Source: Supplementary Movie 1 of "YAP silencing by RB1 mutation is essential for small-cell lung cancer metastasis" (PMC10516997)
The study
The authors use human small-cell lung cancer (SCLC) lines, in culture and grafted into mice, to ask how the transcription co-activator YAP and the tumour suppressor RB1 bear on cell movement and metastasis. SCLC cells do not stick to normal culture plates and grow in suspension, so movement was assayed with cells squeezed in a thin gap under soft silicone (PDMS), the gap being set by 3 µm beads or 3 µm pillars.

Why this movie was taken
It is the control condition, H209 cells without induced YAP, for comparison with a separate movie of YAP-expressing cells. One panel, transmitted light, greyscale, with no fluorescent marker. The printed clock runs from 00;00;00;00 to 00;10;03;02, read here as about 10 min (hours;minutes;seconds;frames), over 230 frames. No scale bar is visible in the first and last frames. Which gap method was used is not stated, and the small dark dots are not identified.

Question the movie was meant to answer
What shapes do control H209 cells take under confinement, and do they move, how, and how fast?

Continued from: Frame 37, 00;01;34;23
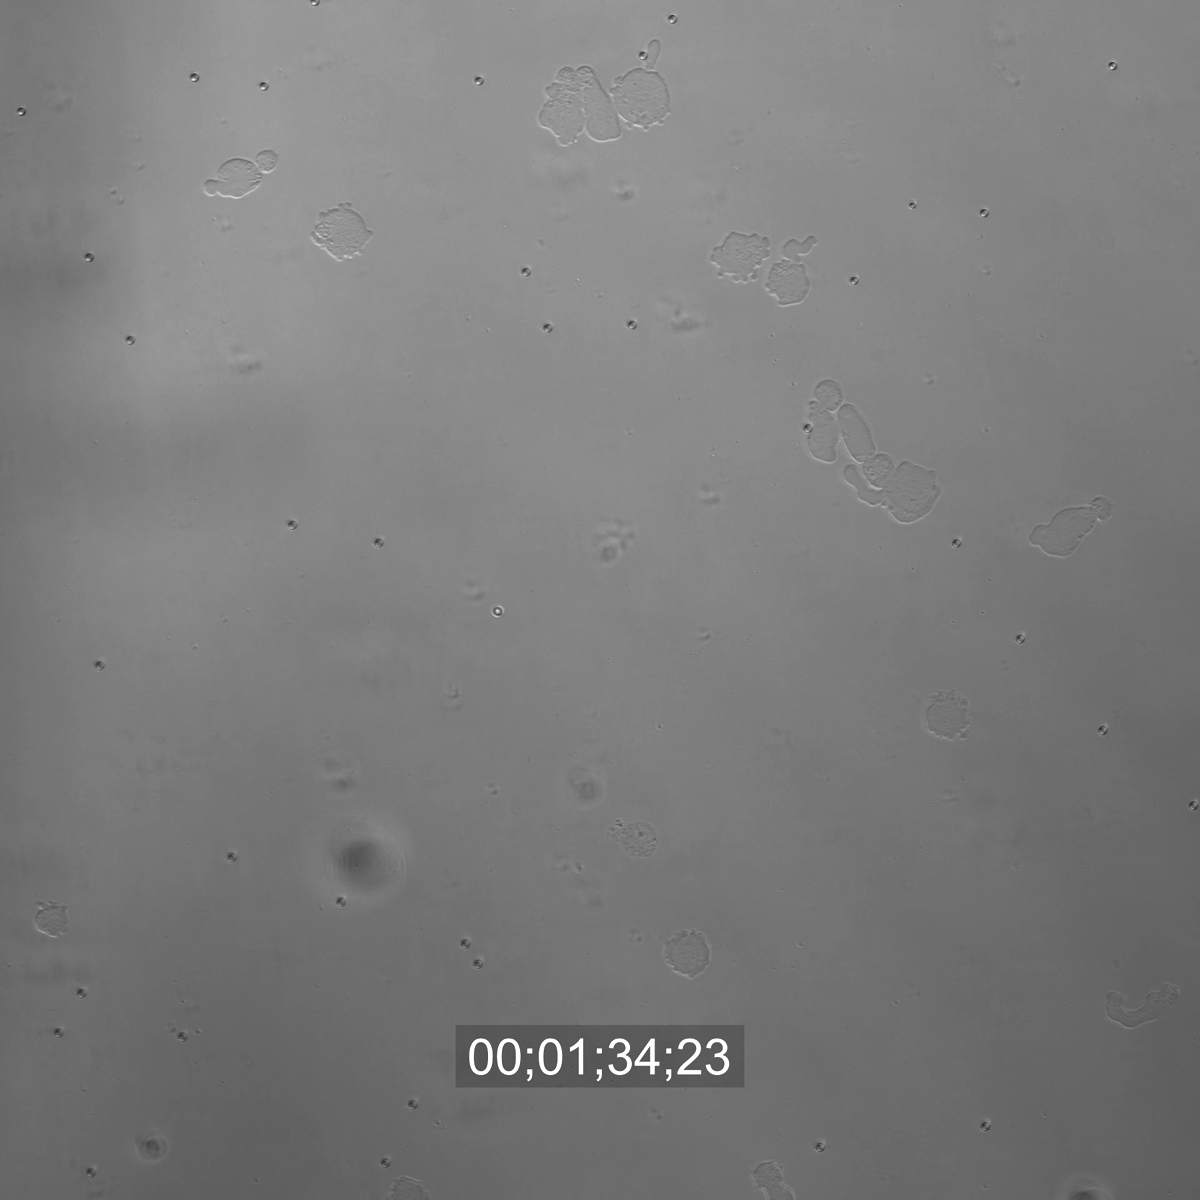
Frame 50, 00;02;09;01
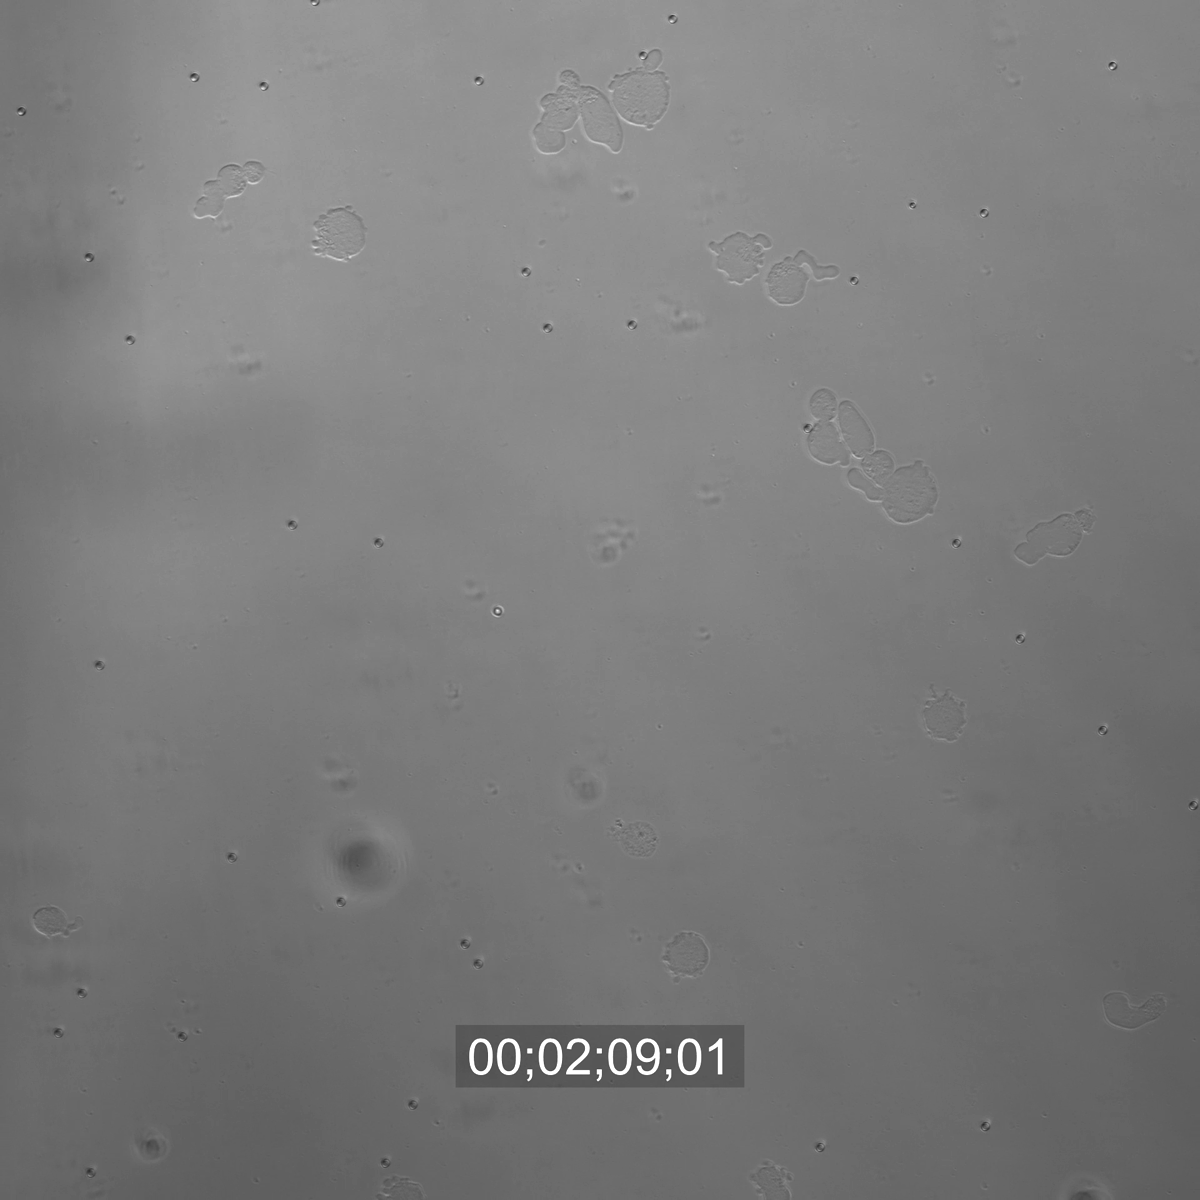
The two migrators carry their contents forward through successive lobes. In the upper-left cell, the new front lobe enlarges as the main body shrinks, leaving a chain of rounded lobes joined by constrictions, and the path bends slightly as that lobe grows off the old axis. The far-right cell extends a blunt front while its rear knob closes in. Fronts gain about 6–8 µm and rears 4–6 µm in 34 s if the dots are 3 µm beads. That is roughly 8–13 µm/min, much as before. The cell at the lower right edge mainly pulls in its rear, so front and rear need not advance in step.

Several other cells redistribute their blebs. The small roundish cell at the left edge pushes out a thin-necked bleb about 5–6 µm long within about 20 s, and its body does not follow. The lumpy cell in the top cluster swells smooth lobes, and its smooth neighbour slides a few micrometres. The right-hand cell of the separated pair extends a bent arm, but its body stays put. The roundish cell near the upper-left migrator becomes smooth on one side and bumpy on the other, probably because its cortex is uneven, yet it hardly travels: asymmetric blebbing alone is not enough to move it.

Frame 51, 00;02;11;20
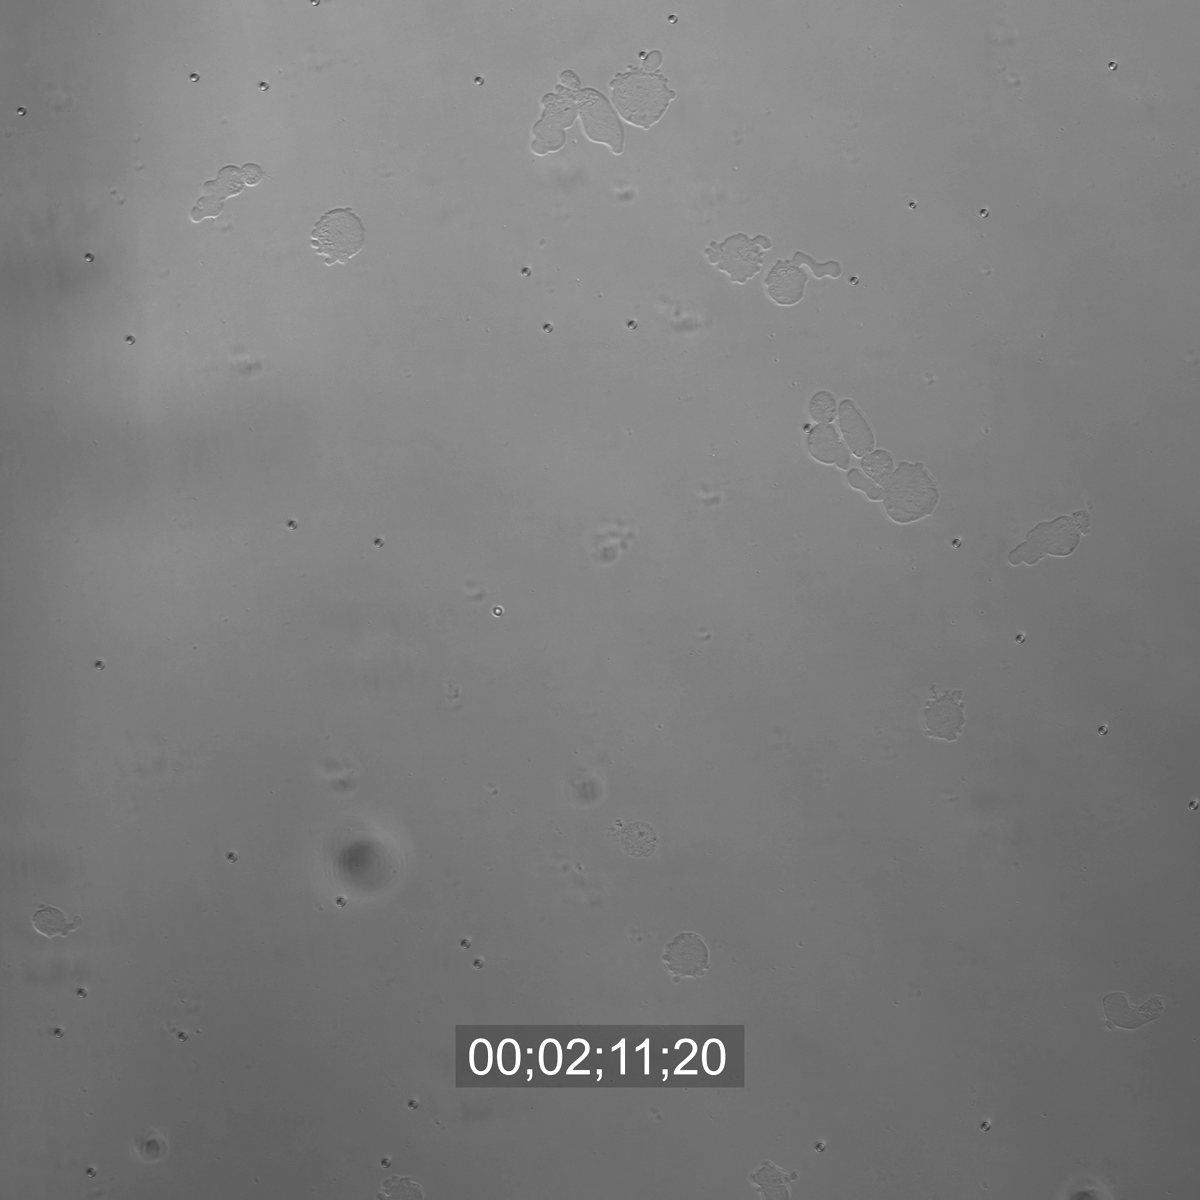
The two migrators push on in one image step of about 5 s, each with a fresh protrusion at its established front; the fronts gain about 1–2 µm (if the dots are 3 µm beads). In the upper-left cell, the leading lobe advances and the rear knob follows by about 1 µm. The far-right cell replaces its blunt front with a narrower, rounded lobe while its rear barely moves, probably because the cortex yielded over only part of the leading edge. As before, so short a step does not change the speed estimate.

Elsewhere, blebs rearrange without clear travel. The lumpy cell in the top cluster partly loses the deep folds between its smooth lobes and becomes bumpier, as expected if cortex is re-forming and contracting there, while its smooth neighbour broadens. The right-hand cell of the separated pair thins its arm near the base as the tip rounds up, perhaps because fluid is squeezed outward, yet its body stays put. The isolated roundish cell at right gains bumps along one side without moving, and the roundish and granular cells near the clock hardly change.

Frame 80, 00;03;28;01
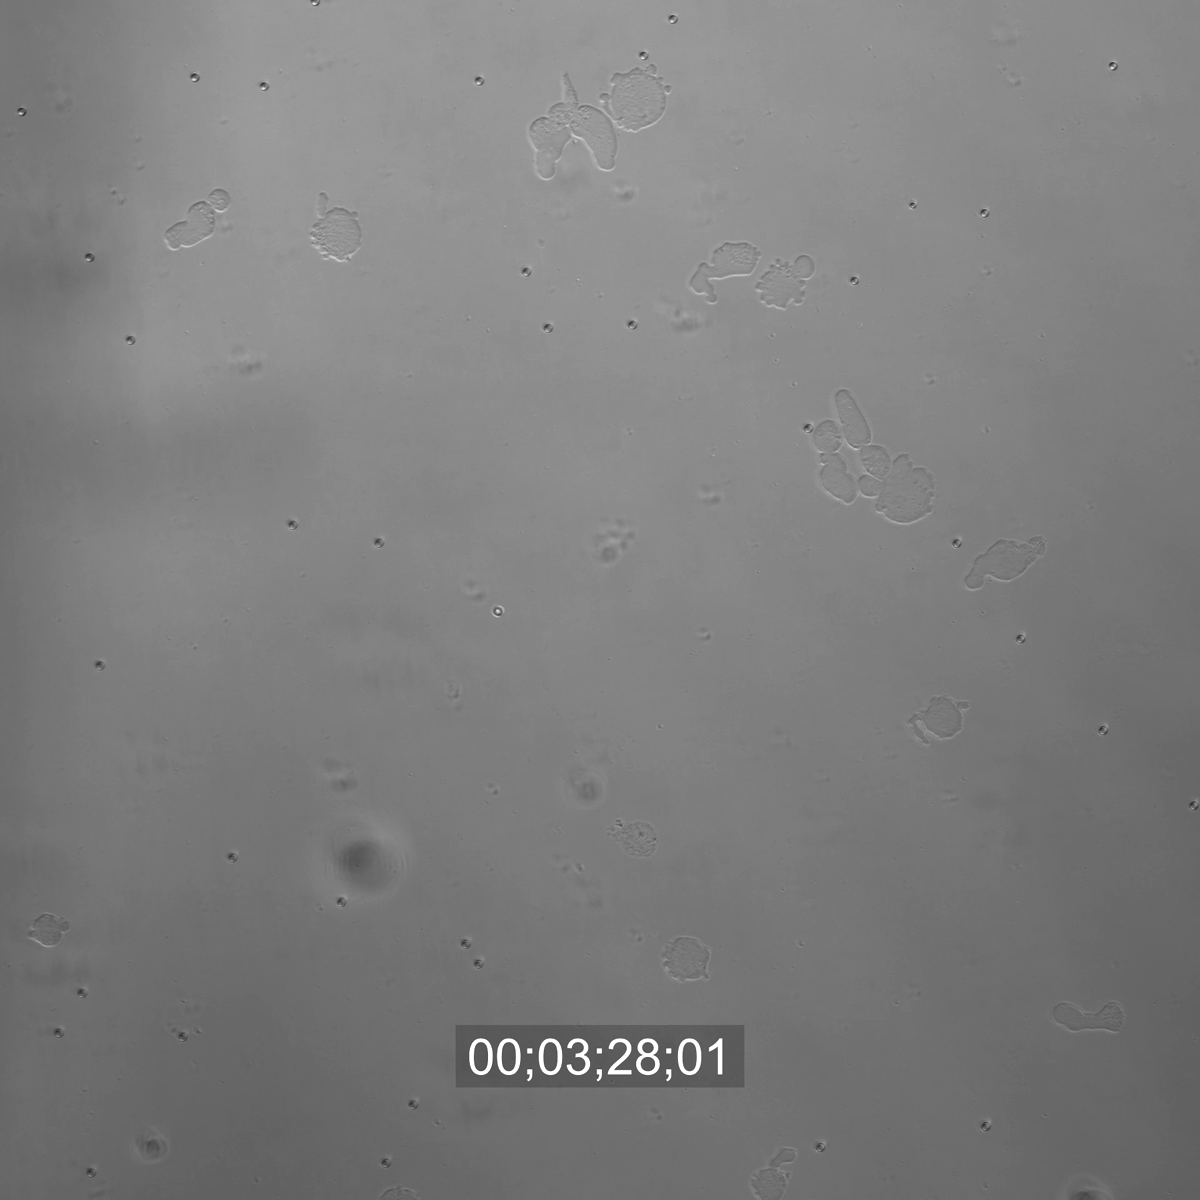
Three cells now migrate persistently, and a polarised shape is holding for over a minute. If the dots are 3 µm beads, the upper-left and far-right cells travel about 11–16 µm in 76 s (9–13 µm/min), with fronts and rears covering similar distances. The upper-left cell tows its rear as a rounded knob on a very narrow neck; the far-right cell narrows its front into a lobe. The lower-right cell, which I last saw mainly retracting, moves about 13 µm and ends as a two-lobed dumbbell, probably by forward flow plus rear contraction. The smaller lobed cell slides on past its dot and the elongated neighbour.

Large protrusions elsewhere still fail to carry bodies. In the separated pair, the right-hand cell draws its arm back into one round lobe and grows bumps around the rest of its body, while the left-hand one pushes a bent lobe outward. The left-edge cell shortens its necked bleb into a round bud. The isolated roundish cell at right shifts its main protrusions to the opposite side without travelling. Persistence of one front, rather than bleb size, seems to distinguish migrators, probably because cortical flow stays oriented.

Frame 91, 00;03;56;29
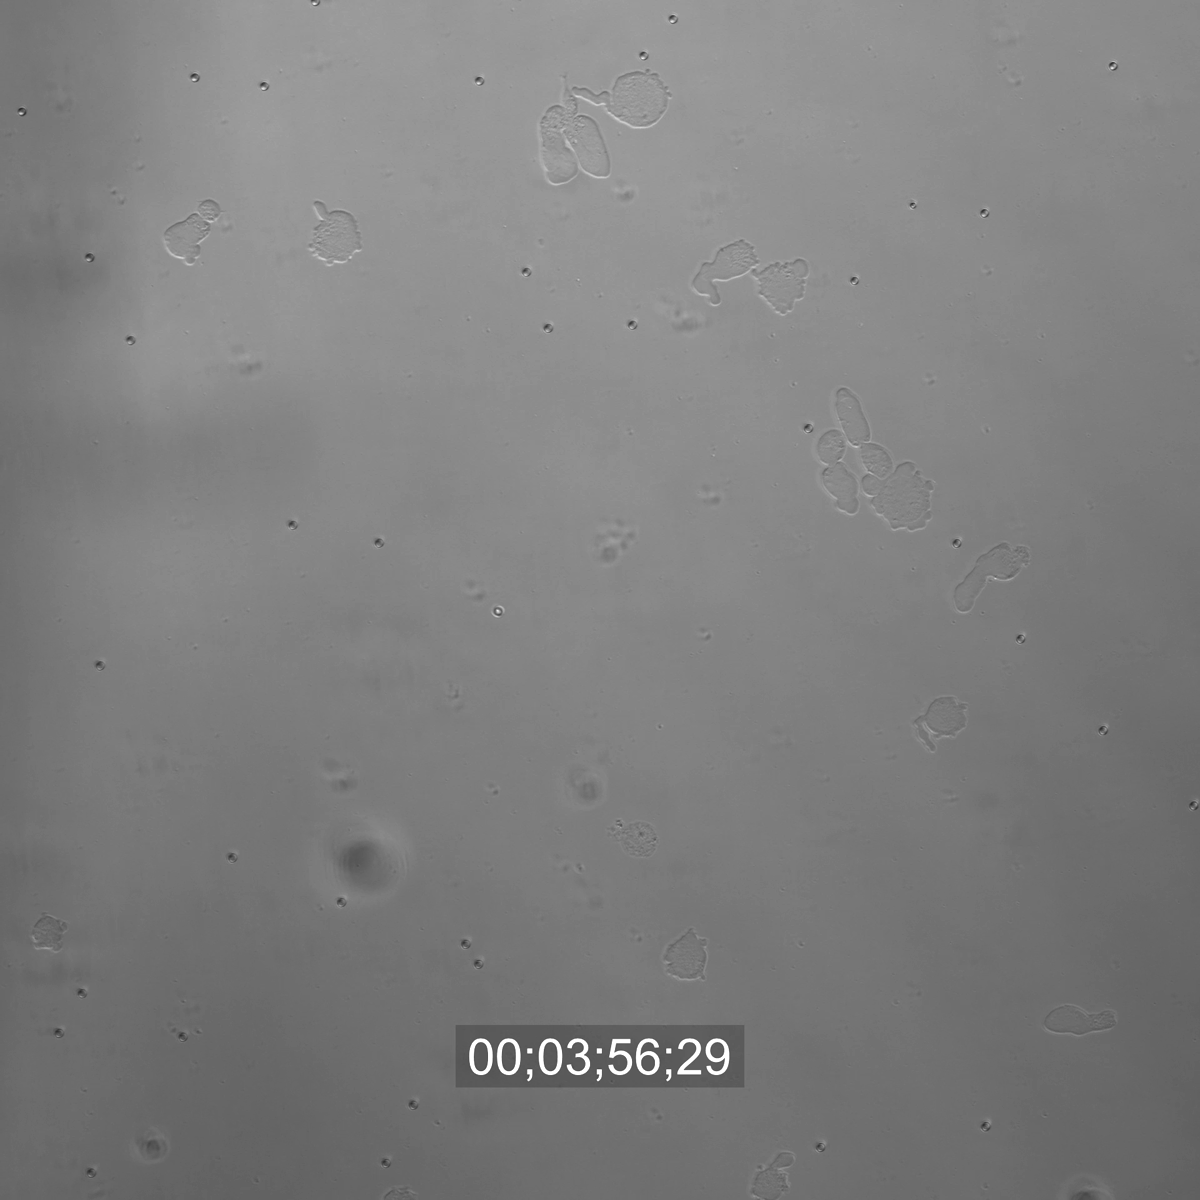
The three migrators keep moving, but they now advance differently. The far-right cell swings its front onto a steeper path and stretches it into a long, smooth lobe, gaining about 6–7 µm in 29 s while its bumpy rear gains about 5 µm (10–14 µm/min if the dots are 3 µm beads). The upper-left cell pulls its rear knob in by about 4 µm, but its old leading edge barely advances. New bumps form on one flank, so its front may be turning as pressure finds a weaker patch of cortex. The lower-right cell empties its rear lobe into a swollen front, advancing only about 2–3 µm.

In the top cluster, the round cell loses most of its bumps on one side and extends a thin arm toward its lobed neighbour, whose smooth lobes draw together. The right-hand cell of the separated pair resorbs its large round lobe, probably as cortex re-forms and contracts beneath it. The previously quiet cell near the clock grows a pointed apex with little travel; its granular neighbour stays unchanged.

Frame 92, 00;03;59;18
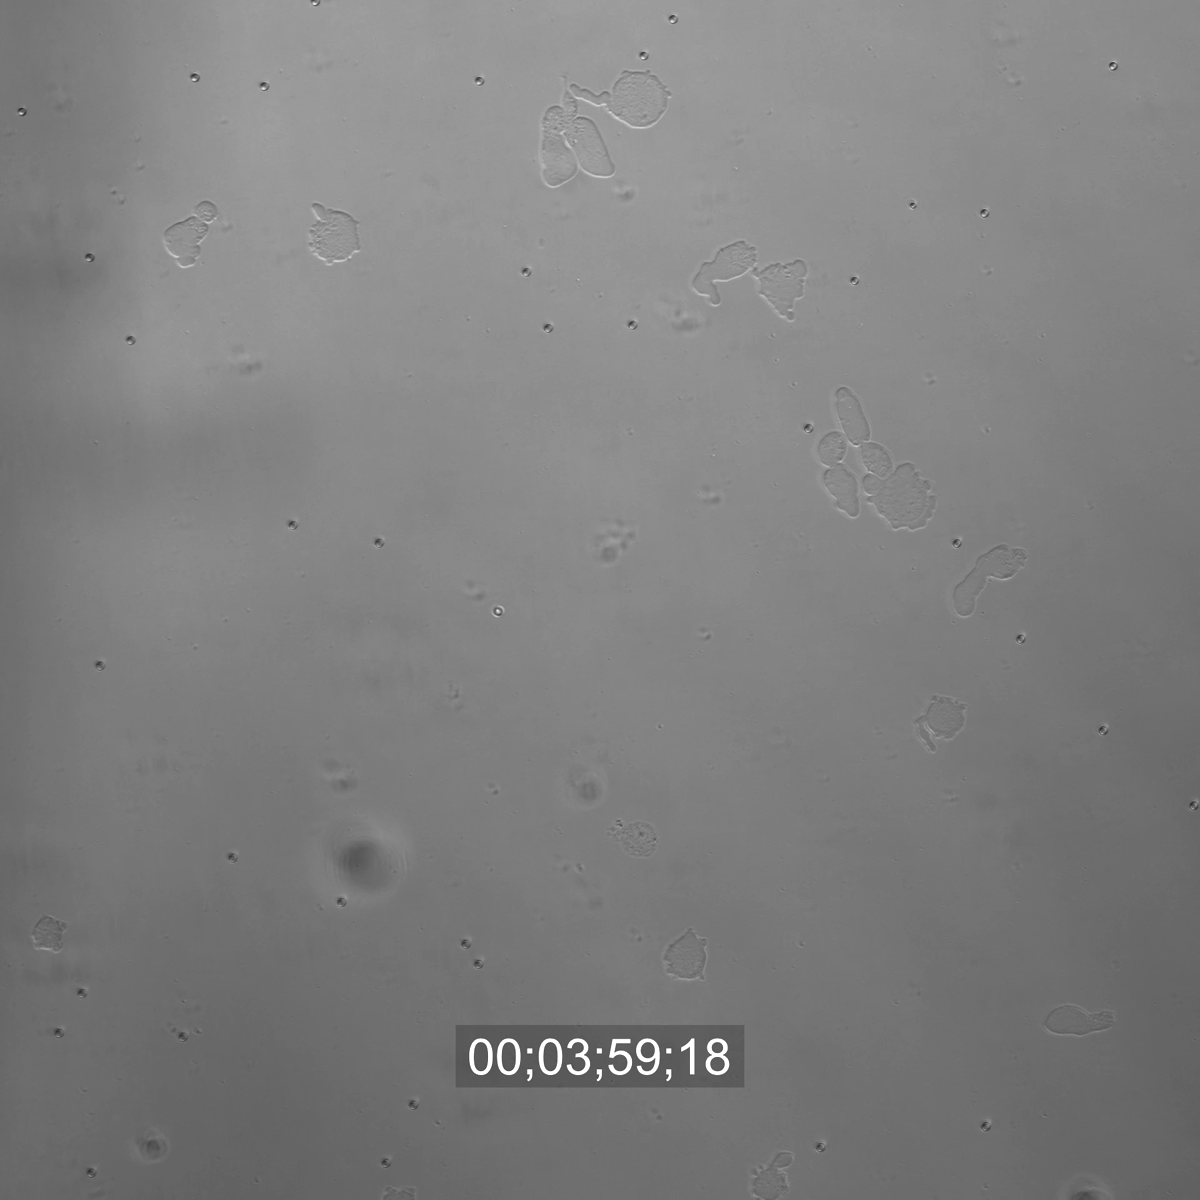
The upper-left migrator seems to be turning: in one image step of about 5 s its flank protrusion swells into a broader, rounder lobe while the rear knob draws in by about 1 µm (if the dots are 3 µm beads). This supports my guess that pressure has found a weaker patch of cortex off the old axis. The far-right cell keeps its new course, widening its smooth front lobe and advancing about 1 µm while its bumpy rear closes in slightly. The lower-right cell mostly holds its front and pulls its rear in a little. So short a step does not alter the speed estimates.

In the separated pair, the right-hand cell extends a tapering, bumpy protrusion on the side opposite its shrunken round lobe. Probably the old bleb's cortex has contracted and outflow has shifted, but the body stays put. The smooth lobes in the top cluster lengthen slightly at their free ends. The pointed cell near the clock and its granular neighbour hardly change.

